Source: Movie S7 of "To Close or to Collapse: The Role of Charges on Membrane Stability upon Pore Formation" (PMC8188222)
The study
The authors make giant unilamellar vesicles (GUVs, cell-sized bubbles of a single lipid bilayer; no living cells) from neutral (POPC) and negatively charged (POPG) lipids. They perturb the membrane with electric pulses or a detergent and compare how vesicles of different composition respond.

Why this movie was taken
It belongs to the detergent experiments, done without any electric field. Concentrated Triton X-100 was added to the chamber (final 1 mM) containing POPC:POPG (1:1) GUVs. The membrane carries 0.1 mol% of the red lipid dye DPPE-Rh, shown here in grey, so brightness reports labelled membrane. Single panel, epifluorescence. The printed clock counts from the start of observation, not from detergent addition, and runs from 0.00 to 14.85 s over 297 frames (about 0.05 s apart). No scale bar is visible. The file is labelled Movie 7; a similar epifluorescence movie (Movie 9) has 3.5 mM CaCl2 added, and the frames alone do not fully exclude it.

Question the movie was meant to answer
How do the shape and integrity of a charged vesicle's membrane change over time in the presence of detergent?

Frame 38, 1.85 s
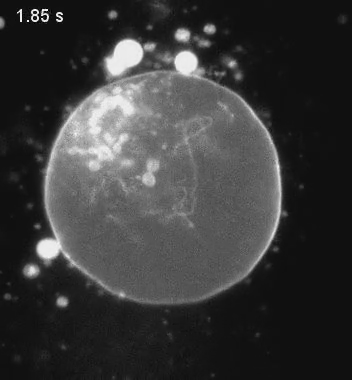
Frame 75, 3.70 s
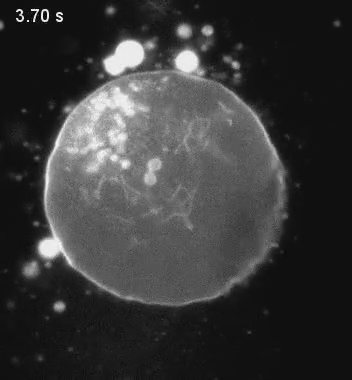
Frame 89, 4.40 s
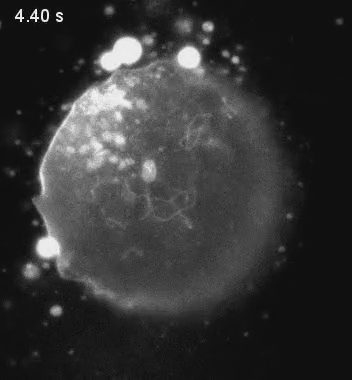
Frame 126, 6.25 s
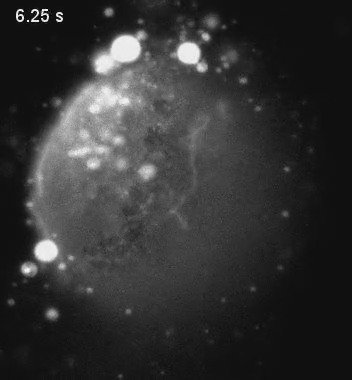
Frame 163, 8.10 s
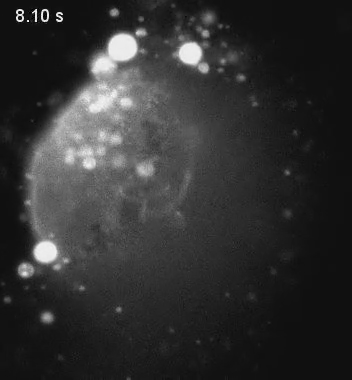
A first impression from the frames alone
A dumbbell inside the vesicle loses its neck and becomes one sphere as the pore boundary passes. The frames show two beads with a clear waist through 3.80 s, a rod by about 4.2 s, an ovoid at 4.40 to 4.65 s and a round body by 5.05 s. The notes estimate a final diameter near 1.4 times one bead. By geometry, two equal spheres merging at constant area give a diameter ratio of 1.41 and need about 41 percent more enclosed volume. Inference: solution entered within about a second, so the small membrane probably became permeable, and the curvature that kept the neck narrow was lost when the inside and outside solutions mixed. Added area from Triton alone would make the body floppier, not rounder. The dumbbell could therefore act as a local reporter of when outside solution arrives.

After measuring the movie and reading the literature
Trapped dumbbell vesicle rounds up when its shelter bursts
In one movie of a giant lipid bubble bursting in detergent, a small dumbbell-shaped bubble inside it became a single sphere in about a second, and in a second such movie 8 of 10 tracked inner bodies also rounded up while still looking full of sugar; why they round was not tested.

What was not tested comes first. These movies hold no soluble dye around a dumbbell, no osmolarity and no same-bath burst without Triton. The cause is inference.

The shape change is real, in one dumbbell. Two touching beads keep their waist until the giant vesicle bursts. Background beside them drops from 98 to 74 between frames 76 and 79, and the waist starts to widen one or two frames later. The body becomes a rod, an ovoid and, by frame 97, a near-sphere, about 0.9 s in all. Beads of roughly 12-13.7 px yield a body of 18.5-19.8 px. That ratio fits constant area and 35-50% more volume, although apparent area dips 20% on the way and the sphere is sharp only briefly.

Movie 6, one other Triton-treated vesicle in phase contrast, repeats the rounding. Of 10 tracked inner bodies, 8 were elongated and became round. Two did not: a branched network ended as two touching spheres, and a compact body became elongated. Bodies farther from the pore rounded later (correlation 0.86, p = 0.007, 8 bodies). The more direct test, rounding against local darkening, was not significant (0.64, p = 0.086), with lags up to 42 frames. Arrival of outside solution is therefore plausible, not shown.

All 10 bodies stay phase-dark to the end. Sucrose looks dark in glucose, so in Movie 6 most sucrose was retained, and the claim that inside and outside mixed is not supported. Volume gain is not cleanly reproduced there either: one rod swells from 1140 to 2180 and falls to 1240, another ends smaller than it began. Membrane loss or contrast-dependent edges could explain this.

Controls are limited. Without Triton, one bead chain keeps its waist near a long-lived pore, but its surroundings may not have changed. Without Triton, one oval inner vesicle rounds after electric bursting while keeping its dye, so rounding alone does not show leakage. Fusion of this pair remains open.

Figure 5C of the source prints this same dumbbell, rod and sphere, and 5B prints the Movie 6 bodies. The text passages, supplement legends and Figure S1 do not describe the change. The nearest paper opened reports volume rise through size-selective nystatin pores with sucrose in and glucose out. What remains new is modest: inner bodies in two Triton-burst vesicles lose necks or elongation after the burst and mostly keep their sugar. External dye and a detergent-free burst in the same bath would decide the cause.

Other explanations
1. Full permeabilization with inside and outside mixed (first reader's strong form): about 0.1. Against: 10 of 10 Movie 6 bodies stay phase-dark to the end. Movie 7 has no contents marker.
2. Plain osmotic water entry through an intact membrane: about 0.2. For: contents retained. Against: bath stated isotonic for pulse experiments; I estimate a gradient near 0.2 M at textbook water permeability. Bath osmolarity after Triton addition is unknown and Triton may raise water permeability.
3. Spontaneous curvature change (sugar or Triton asymmetry) as sole cause: about 0.1. It fits the early narrowing at held length; cannot alone give a sphere at fixed area and volume.
4. Fusion of two separate vesicles: about 0.1. Same end geometry; earlier neck unresolved. Single Movie 6 rods need no fusion, but this pair is not excluded.
5. Area loss by detergent: about 0.1. Ratio near 1.4 speaks against it during frames 79-98, but Movie 6 shrinkage and later Movie 7 diameters suggest it or an optical shift later.
6. Mechanical relaxation, tilt or focus: about 0.1. Movie 3, without Triton: axes 28.4/20.5 to 23.0/21.0 in under 0.6 s, red dye 67 to 64. Rounding alone is therefore no evidence of permeability.

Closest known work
Nearest opened: PMC5082891 (opened, passages). Same: size-selective leak with glucose outside and sucrose inside drives water entry and volume rise, compact shapes. Differs: nystatin, whole vesicles and cells; not sheltered dumbbells after an outer burst. Left as new: neck opening and rounding of inner bodies timed to the burst (1 dumbbell, plus 8 of 10 bodies).
PMC10859933 (opened, passages): osmotic cycles make inner beads and pearls; hypotonic steps resorb some and drive water flux through daughters. No detergent or bursting mother.
PMC6081385 (opened, passages): inward tubes and buds in charged electroformed vesicles from leaflet asymmetry; no burst-driven inflation in passages read.
PMC8188222 (source, opened): same events pictured in Figure 5B,C, not described.
PMC8785185 (search abstract only, not opened): bending energy against osmotic pressure.

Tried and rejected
- First Movie 6 segmentation swapped targets when faint; replaced by backward tracking.
- Local darkening as a direct arrival test: run, not significant.
- Volume gain in Movie 6: not cleanly reproduced.
- Fixed-aperture brightness as an area measure: contaminated.
- Movie 4 as a strict control: chain keeps its waist (21 px at frame 1, 18-20 at 129-137), but it is saturated, the focus wanders and surroundings may not have exchanged.
- Sizes after frame 102: defocus.
- Missing tests that cannot be run here: soluble dye with dumbbells, osmolarity, two-colour fusion.
- Five mechanism-oriented searches found no exact precedent; titles and abstracts only.

